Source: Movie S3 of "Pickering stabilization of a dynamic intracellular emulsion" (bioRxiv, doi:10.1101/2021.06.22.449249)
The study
The authors examine what controls the behaviour of P granules, membraneless protein condensates of the C. elegans germline, using purified proteins, live imaging of oocytes and one-cell zygotes, and simulations. They compare wild type with mutants lacking the proteins MEG-3 and MEG-4.

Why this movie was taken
It is the wild-type recording for live tracking of individual condensates while the zygote polarizes along its anterior-posterior axis; a separate movie shows the mutant. One live wild-type one-cell zygote (strain JH3914), dissected out of the uterus, expresses PGL-3::mCherry, shown in white, which marks PGL-3, a core P granule protein. Single panel. Each frame is a maximum intensity projection through half the zygote's depth, with stacks taken about every 5 s. The movie runs from pronuclear formation (labelled in the first frame) to pronuclear meeting, 0 to 428.4 s on the printed clock. Images in this tracking set were corrected for photobleaching. Scale bar 5 µm. The anterior-posterior orientation is not stated for this movie.

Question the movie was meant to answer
How, if at all, do the number, size and position of PGL-3 condensates change over this period, and does this differ between regions of the zygote?

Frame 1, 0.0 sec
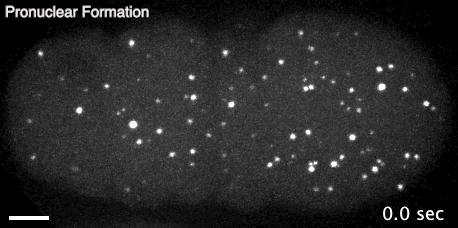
The one-cell C. elegans zygote is about to divide its germline material unequally. Its P granules are RNA-protein condensates in which PGL-3, the protein tagged here, forms a liquid-like core that exchanges with dissolved PGL-3 in the cytoplasm. In other work, MEG-3 and MEG-4 form small clusters on the granule surface. As PAR proteins polarize the zygote, MEX-5 builds up anteriorly and limits access to RNA (PMC5262379); granules dissolve there and persist or grow posteriorly, so the germline daughter inherits them. This recording tests how individual condensates grow, shrink, move or fuse in that gradient when the MEG proteins are present.

At pronuclear formation, PGL-3 is already condensed into about 90 clear granules throughout the zygote, above a dim, diffuse signal that is probably mostly dissolved protein. Granules range from barely resolved specks to bodies near 1 µm, and large ones occur in both halves, so neither half has lost its condensates. One half already holds about 60 against 30 in the other, an early bias. The poorer half has shallow surface indentations, probably cortical ruffles, and a dim, rounded patch near its pole that is probably the oocyte pronucleus; both suggest that the granule-rich, smoother half is posterior. Several granules sit almost touching, but a projection cannot show whether they are in contact or fusing.

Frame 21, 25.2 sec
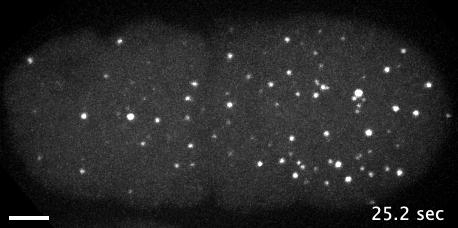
The zygote is stirring its cytoplasm, and P granules are being carried by it. In the granule-rich half, interior granules shift about 1–2 µm toward that half's pole, while several nearer the cell edges travel about 1.5–3 µm the opposite way. At roughly 0.1 µm/s, this coherent counterflow is more likely bulk transport than diffusion. It fits the pattern known from polarizing zygotes, in which actomyosin pulls cortex anteriorly and inner cytoplasm returns posteriorly. The mid-cell indentation narrows into a sharper cleft, which could be an early pseudocleavage furrow or a deep ruffle.

Flow does not sweep all granules one way: the largest posterior granule moves back toward mid-cell, ending beside smaller ones without a clear merger. Anterior loss has already begun: in these 25 s the condensed PGL-3 signal in that half falls by about a third, as small granules fade and the large ones lose a little brightness, while the posterior total is unchanged. One granule near the anterior edge brightens, so movement into or out of the imaged half-depth also contributes, but a one-sided fall points to dissolution.

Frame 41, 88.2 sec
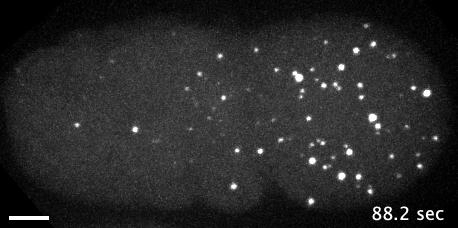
The zygote is now clearing P granules from the anterior while keeping those in the posterior. Most small granules in the anterior half fade gradually near where they were rather than travelling across the cell, and the two largest there shrink and dim. Exit from the imaged depth may remove some, but widespread fading suggests dissolution, with PGL-3 returning to the cytoplasm, probably as MEX-5 activity rises. This strengthens the orientation guess.

Posterior granules persist, and several brighten, so the condensed signal there rises by nearly a fifth, consistent with growth from dissolved PGL-3. Near the posterior pole two granules come side by side at about 32 s and then part by several micrometres; one of them brightens about 1.6-fold afterwards without having absorbed the other. Others also meet and separate, so proximity alone does not ensure merging.

Flow still mixes the posterior: its largest granule travels about 7 µm toward mid-cell, as does one along the edge, roughly 0.1 µm/s. The earlier mid-cell cleft was probably a transient ruffle, since it relaxes while a more posterior indentation deepens, now the better pseudocleavage candidate.

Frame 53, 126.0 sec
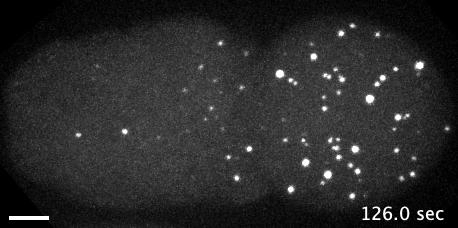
The zygote is sharpening its P granule asymmetry mainly through local loss, while flow keeps rearranging the survivors. Anterior to the furrow, most remaining granules dim but move only 1–2 µm, including several close to the boundary, so the zone of loss probably reaches almost to mid-cell. One small granule there brightens slightly, perhaps by moving deeper into the imaged depth. The two granules nearest the anterior pole persist, weaker, as expected if larger condensates take longer to dissolve.

Posterior granules hold their number and brightness while circulating: those near the edges move 2–3 µm anteriorly, and some central ones move 2–5 µm toward the posterior pole. This fits continuing cortical and return flows, and shows that large granules are not simply being gathered at the pole.

Contact still rarely leads to fusion. Two small granules crowd against the largest one and then separate from it, and a nearly touching pair is pulled about 4 µm apart, so they had probably overlapped at different depths or failed to coalesce.

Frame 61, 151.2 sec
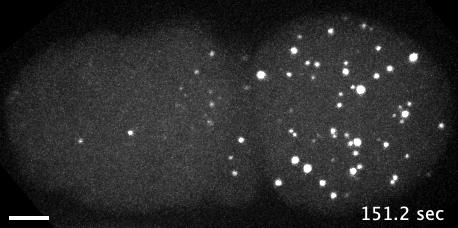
The zygote is constricting at its waist while anterior granules continue to dissolve. The furrow narrows from about 16 to 14 µm and shifts about 1 µm anteriorly as the posterior half rounds up, strengthening its reading as the pseudocleavage furrow, a transient product of cortical contraction. Posterior granules near the edges move with it, about 1–2 µm, while many interior ones drift about 1 µm back toward the pole, so the counterflow persists. The large granule beside the furrow advances without crossing it and stays bright.

Just anterior to the furrow, small granules fade with little displacement, whereas a larger one nearby holds its brightness. This fits local dissolution that takes longer for bigger condensates, though depth changes may add to it.

Posterior granules again meet without fusing. Two pairs briefly blend into elongated spots and then separate, and several small granules surround a larger one near the pole yet remain distinct. They may have passed at different depths, or surface MEG clusters could hinder coalescence; MEG proteins are not labelled here.

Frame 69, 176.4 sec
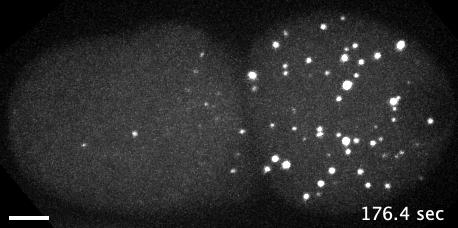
The zygote is still clearing its anterior, now right up to the pseudocleavage furrow. The larger granule just anterior to the furrow, previously steady, dims with only about 1 µm of movement, and one of its small neighbours nearly vanishes. This supports delayed rather than absent dissolution of bigger condensates. The two granules nearest the anterior pole still survive.

Posterior granules drift anteriorly as a population: those near the edges move about 2–3.5 µm and many interior ones 1–2 µm, while the furrow shifts slightly the same way. Return flow is harder to see now. Yet none clearly crosses the furrow, and the large granule beside it stays bright.

Encounters remain mostly non-productive. A small granule passes around a larger one, from its anterior to its posterior side, then separates. Two others approach the largest granule: one reappears beyond it, while the second is lost from view, either fused or hidden by the projection. The cluster near the pole loosens, so posterior condensates mix without coarsening much.

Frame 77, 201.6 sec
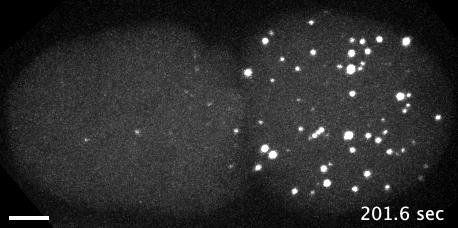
The zygote is now dissolving even its longest-lasting anterior P granules. The two nearest the anterior pole, which had outlasted their neighbours, both dim while moving less than 1 µm, and those just anterior to the furrow also fade in place. This further supports slower local dissolution of larger condensates.

Posterior counterflow is clear again. Granules along the edges just behind the furrow move about 1.5–2 µm anteriorly, while most interior and pole-side ones move 1–2 µm toward the pole. At the furrow a large granule edges anteriorly while its dim neighbour travels about 2.5 µm posteriorly, so flow recirculates material there.

One small granule touches a large central one and becomes a bulge that keeps the body lopsided to the end of the interval; this is contact or overlap, since the shape has not rounded. Other encounters are equally unproductive: small granules around the largest remain distinct, and another pair becomes a short chain. A faint granule nearer the pole brightens within about 12 s, through growth or entry into the imaged depth.

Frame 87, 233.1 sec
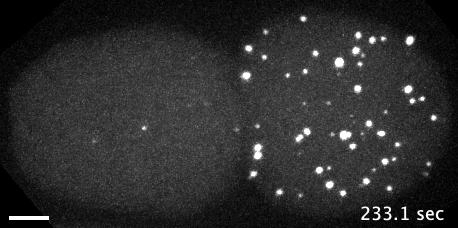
The zygote has nearly finished clearing its anterior P granules, and its pseudocleavage furrow reaches its deepest, a waist of about 12 µm. Remnants just anterior to the furrow fade almost to background. Of the two long-lived anterior granules, one weakens, but the other drifts about 1 µm posteriorly and slightly brightens, so its dissolution is not steady, or it moved within the imaged depth.

One posterior encounter now very probably ends in fusion. Near the pole, two small granules join into an elongated body at about 214 s, which rounds by the next stack 6 s later and stays single with roughly their combined brightness, as expected of a liquid-like PGL-3 core. Other contacts do not pass that test: a pair near the cell edge overlaps as one spot only in the last stack, the short chain packs into two bodies that stay elongated, the two large granules beside the furrow stay distinct, and a small one shifts around a large central granule without merging.

Counterflow continues more weakly: edge granules behind the furrow advance about 1–2 µm anteriorly while some interior ones move 1–2 µm poleward, which probably creates these encounters.

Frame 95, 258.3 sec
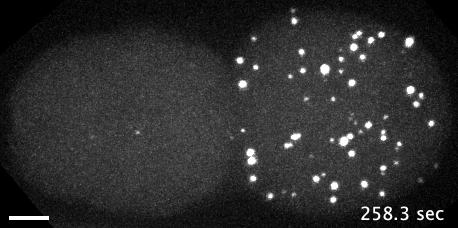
The zygote's surviving posterior P granules are mostly keeping their separate identities while they grow. The short chain reopens into at least three granules, which regroup into two elongated bodies. A spot near the cell edge resolves into two, as does an elongated one nearer the pole, and the small granule abutting the large central one moves off it. Another emerges beside the largest granule. Most had probably overlapped in depth or docked without mixing, as expected if something at the surface, perhaps MEG clusters, resists fusion. The fused granule near the pole is an exception and stays single. Over these 25 s the posterior's condensed PGL-3 signal rises by over a tenth, so growth does not depend on merging.

Granules along the edges behind the furrow, and the largest granule, move about 1–2 µm anteriorly, while a few faint interior ones drift under 1 µm poleward. The furrow edges forward with them and has begun to open, its waist widening by about 1 µm, yet no bright granule clearly crosses it.

In the anterior, the brighter survivor now dims, drifting back about 1 µm, and dissolution is almost complete.

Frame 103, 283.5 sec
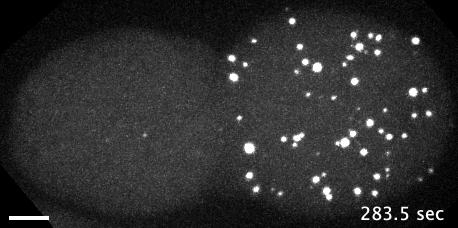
Two large P granules beside the furrow, which had stayed distinct despite lying close together, now very probably fuse. They press together over about 10 s, become one elongated body, and relax within another 6 s or so into a single round, larger granule. The rounding suggests a liquid-like PGL-3 pool coalescing, although only continued persistence as one body would rule out overlap in depth. Any surface barrier, from MEG clusters or otherwise, therefore delays fusion rather than preventing it.

Most other contacts still fail to merge. The elongated bodies I described just posterior to the furrow open into about four granules, and one small granule leaves the large central one as another comes to abut it. A small granule touching another large one disappears, so it either fused or became hidden.

Granules along both posterior edges move about 1–2 µm anteriorly, while some interior ones drift poleward. The surviving anterior granule stays faint, drifting about 1 µm posteriorly.

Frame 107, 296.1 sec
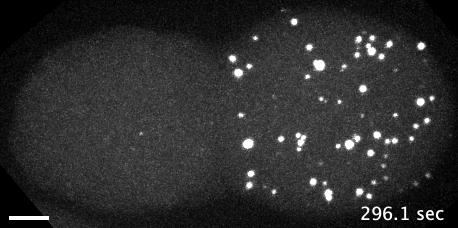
The fusion beside the furrow now looks secure: the merged P granule stays single and round for another 12 s or so, making overlap in depth unlikely and supporting liquid-like coalescence of its PGL-3 core.

Elsewhere, the zygote's return flow carries many interior granules about 1–2 µm toward the posterior pole, large and small alike. Granules along one posterior edge creep only about 1 µm anteriorly, while many near the opposite edge join the poleward drift, so the counterflow is lopsided here, possibly as cortical flow weakens.

These movements create contacts without clear fusion. One granule approaches the large central one and forms a shoulder on it, a second brightens against another large granule, and a pair near the edge turns yet stays two-lobed. The small cluster behind the furrow also remains separate.

One posterior granule dims as it moves, perhaps leaving the imaged depth. The last clear anterior granule also dims, with only about 0.5 µm of movement, consistent with final dissolution.

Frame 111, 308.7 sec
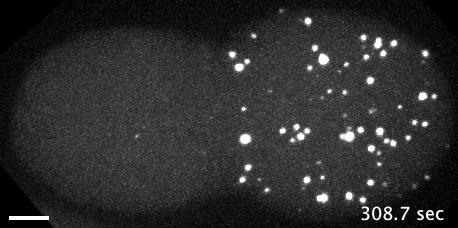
The zygote's posterior cytoplasm now turns more as one lopsided swirl than as symmetric counterflow. Granules along one edge move about 1 µm anteriorly, those along the opposite edge up to 1.7 µm poleward, and many between them drift 0.5–1 µm across the cell axis. The asymmetry seen last time therefore persists, perhaps because cortical pulling is uneven around the circumference.

Flow both makes and breaks contacts. The shoulder on the large central granule moves away as another small granule docks on its anterior side, and the cluster behind the furrow spreads into separate bodies. The two-lobed pair near the edge turns without rounding, so contact alone is not bringing coalescence. A bulge on another large granule separates slightly, then blends into a single, slightly angular body; that overlap is too brief and too irregular in shape to count as fusion.

The fused granule beside the furrow stays round. In the anterior, the last faint granule lingers, so its dissolution is not quite complete.

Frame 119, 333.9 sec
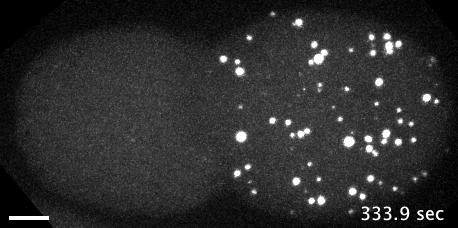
The zygote's largest central P granule probably grows by fusion: the small granule docked on its anterior side sinks into a bulge over about 12 s, then the body becomes round and stays so for at least 6 s. Like the merger beside the furrow, this suggests liquid-like PGL-3 that relaxes after a delay.

Other contacts remain reversible. The two-lobed pair near the edge separates. Nearer the pole, another pair releases one partner as a neighbour docks on the other, and a small granule appears against the largest posterior granule, so disappearance alone is weak evidence of fusion.

Flow still circulates: granules along both edges behind the furrow move about 1–1.5 µm anteriorly, making the swirl less lopsided there, while a group nearer the pole drifts about 1 µm poleward.

The last anterior granule fades almost to background with about 0.6 µm of movement, essentially completing clearance in the imaged half-depth.

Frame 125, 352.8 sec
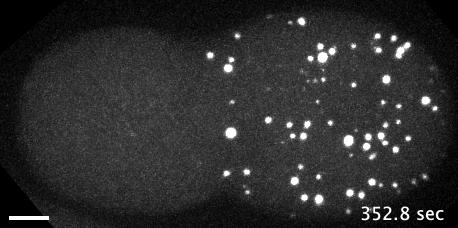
The zygote holds its P granule asymmetry while its waist cytoplasm lurches anteriorly. Several granules behind the furrow, including the large fused one, move about 1.3–1.7 µm that way, mostly in the last 6 s. Edge and interior granules shift together while those farther back barely follow, and the waist, now near 17.5 µm, has been widening from its 12 µm minimum, so a change of cell shape as the furrow relaxes is the likeliest cause. None clearly passes the furrow. A group along one edge near the pole drifts about 1–1.5 µm poleward.

A loose group of faint, small granules is becoming visible in the central posterior cytoplasm beside a large granule. They may be newly condensing from dissolved PGL-3, or entering the imaged depth.

Both recent probable fusion products, beside the furrow and in the centre, stay single, strengthening the case for true coalescence. Other contacts remain reversible: a small granule blends into another large one, reappears as a bulge, then separates, and a touching pair behind the furrow opens. Near the pole, a two-lobed body splits and regroups into a chain of three.

The anterior has only a trace above background, so dissolved PGL-3 is not visibly recondensing there.

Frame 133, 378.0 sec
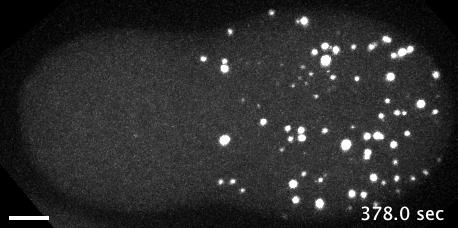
The zygote is continuing to relax its pseudocleavage furrow, as expected for this transient constriction near pronuclear meeting. The waist, which has been opening for about two minutes, reaches roughly 19 µm, probably as cortical actomyosin tension falls. Granules there ride with the changing shape: most move about 1 µm anteriorly, one about 2 µm, and two along one side also spread about 1 µm outward. Farther back, many granules move under 1 µm with no shared direction, so bulk flow has probably weakened.

The asymmetry survives relaxation: the anterior shows no new condensates, consistent with chemical control of dissolution rather than a barrier at the furrow. The posterior, by contrast, gains: its condensed PGL-3 signal rises about a tenth, and several of the faint small granules in its centre sharpen, by growth or by entering the imaged depth. A small granule behind the furrow dims, dissolving or leaving that depth.

Both recent probable fusion products stay single. Elsewhere the three-granule chain opens, while other pairs close into two-lobed or elongated bodies that have not rounded, so these are contacts, not yet fusions.

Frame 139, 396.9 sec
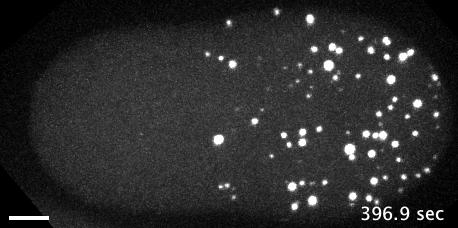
The zygote has largely lost its pseudocleavage furrow, yet P granules do not invade the anterior, further evidence that a furrow barrier is not what keeps it clear. As the waist bulges out to a nearly smooth oval about 21 µm across, the anterior pole retracts about 1.3 µm, consistent with falling cortical tension. Granules at the waist ride outward with the cell edge by about 0.5–1 µm, while interior ones there move about 1 µm anteriorly. Several small ones in this leading group dim while the large fused one stays bright, perhaps from size-dependent dissolution at the border, though they may be leaving the imaged depth.

Farther back, most contacts reopen: a two-lobed body releases a small granule, and an elongated one resolves into two, confirming that these were not fusions. The released granule meets another; within about 12 s they overlap as one spot abutting the largest central granule, which by itself is no evidence of fusion in a projection.

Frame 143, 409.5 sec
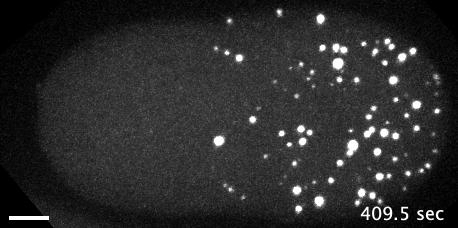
The zygote's peripheral cytoplasm now flows in reverse. P granules along both posterior edges, which had mostly moved anteriorly, shift about 0.3–1 µm toward the posterior pole, three-quarters of them in that direction. Interior ones show no net drift: most stay nearly still and only a minority move 0.5–2 µm anteriorly, so this is neither drift of the whole cell nor a strong return stream. As the waist continues to fill out and the anterior pole retracts about another 1 µm, the relaxing cortex probably slides back posteriorly, although changing shape alone could contribute.

This reversal carries no bright granule into the anterior, where none recondenses. The large fused granule at the border barely moves and stays bright, while small neighbours remain faint.

Contacts keep reopening. The spot abutting the largest central granule opens into two bodies, one moving off and one still touching. Nearby, a granule leaves one partner and contacts another, and two pairs near one edge separate. Both recent fusion products remain single.

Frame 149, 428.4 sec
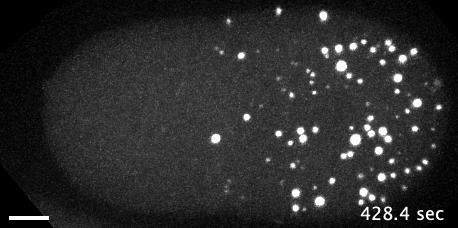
As pronuclear meeting is reached, the zygote holds a sharply posterior population of P granules, and the reversed edge flow subsides. Granules along the posterior edges mostly shift under 0.6 µm, and interior ones up to about 1 µm in mixed directions, while the anterior pole retracts only slightly more. Small granules near the anterior border dim further beside the bright, nearly stationary fused one, consistent with size-dependent dissolution, though some may leave the imaged depth.

Contacts keep forming and breaking: a body abutting the largest central granule leaves it and pairs with a neighbour, another brushes a large granule and separates, and a bulge moves from one granule to the next. Nearby, one small granule dims within about 6 s, probably by changing depth. Both recent fusion products remain single.

In this zygote, then, asymmetry arose through local anterior loss together with posterior gain: behind the border, clear granules went from about 60 to 100 and their summed signal roughly tripled, with only rare fusion, so growth and probably new condensation from dissolved PGL-3 supplied most of it. Whether MEG proteins limit fusion needs the mutant recording.

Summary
P granules are condensates in balance with dissolved PGL-3. In polarizing zygotes, MEX-5 is known to favour dissolution anteriorly; it is not labelled here. At 0 s, granules filled both halves of the zygote, about 60 in the presumed posterior and 30 in the anterior. Anterior loss began at once: the condensed signal there fell by about a third by 25 s and continued to fall, small granules fading near where they lay. By 151 s a few larger ones and faint remnants near the furrow were left, and the last faded almost to background by about 334 s. Posterior granules persisted and grew, and after about 180 s also became more numerous.

Flow, probably actomyosin-driven, circulated them: mostly anteriorly along the edges and poleward inside, lopsided around 284–309 s. The pseudocleavage furrow was deepest at about 190–227 s (waist near 12 µm), then opened progressively and had largely gone by 397 s, without granules invading the anterior; near 409 s the edge flow reversed. Most contacts reopened; three probable fusions (about 217, 283 and 328 s) stayed single for as long as they could be followed. By pronuclear meeting the population was sharply posterior.

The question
This movie answers the wild-type half. Anteriorly, number falls from roughly 30 granules to almost none, with shrinkage and dimming (0, 88.2, 151.2, 283.5, 352.8 s). Posteriorly, number holds near 55–60 for about 150–180 s and then rises to about 100, while large granules become more than twice as common and summed signal roughly triples (compare 0, 176.4, 283.5 and 428.4 s). Granules that start small and are trackable for over 90 s brighten most, typically two- to fourfold; the brightest change little, though they saturate. That is not coarsening at the expense of small neighbours, and fusion is too rare to explain it, so growth and probably new condensation from dissolved PGL-3 are likely. Position changes through flow, but the asymmetry arises by local loss and local gain, not transport across the cell.

In the companion *meg-3 meg-4* recording, a few very large condensates persist in one half to the end and neither half shows a rising number. With one zygote each, and orientation inferred here and unstated there, this is only suggestive. Half-depth projection, bleach correction and saturation leave counts and growth factors approximate.

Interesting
1. Touching granules usually separate, yet mergers near 217 and 283 s rounded within about 6 s. A surface barrier may delay contact-to-fusion while the core stays liquid-like. Confidence is moderate, since depth overlap mimics contact. Test: faster, full-depth two-colour imaging of PGL-3 and MEG-3, comparing fusion per true contact in wild type and *meg-3 meg-4* mutants.

2. Large granules outlast small ones anteriorly: dim ones vanish within about 50 s, bright ones last at least 75 s and the brightest about 300 s. Initial size probably sets survival, partly because there is more to dissolve (confidence fairly high). Large granules could also draw PGL-3 from small neighbours at the border (397–428 s), but small posterior granules growing beside large ones argue against this as a general rule (confidence low). Test: track integrated intensity in full volumes against starting size and neighbour distance.

3. From about 334 s a group of faint granules appears in the central posterior. They may be newly condensed, as expected in cytoplasm supersaturated with PGL-3, or may have moved into the imaged depth. Confidence is moderate for their appearance, low for cause. Test: full-depth imaging that follows each new granule back to its first detection.

4. Edge flow reverses as the furrow finishes relaxing and the anterior pole retracts (397–409 s), with no net interior drift. Cortical recoil may drive it, though shape change alone could. Confidence is moderate for reversal, low for cause. Test: image cortical myosin and yolk granules together, and repeat in pseudocleavage-deficient *nop-1* mutants.

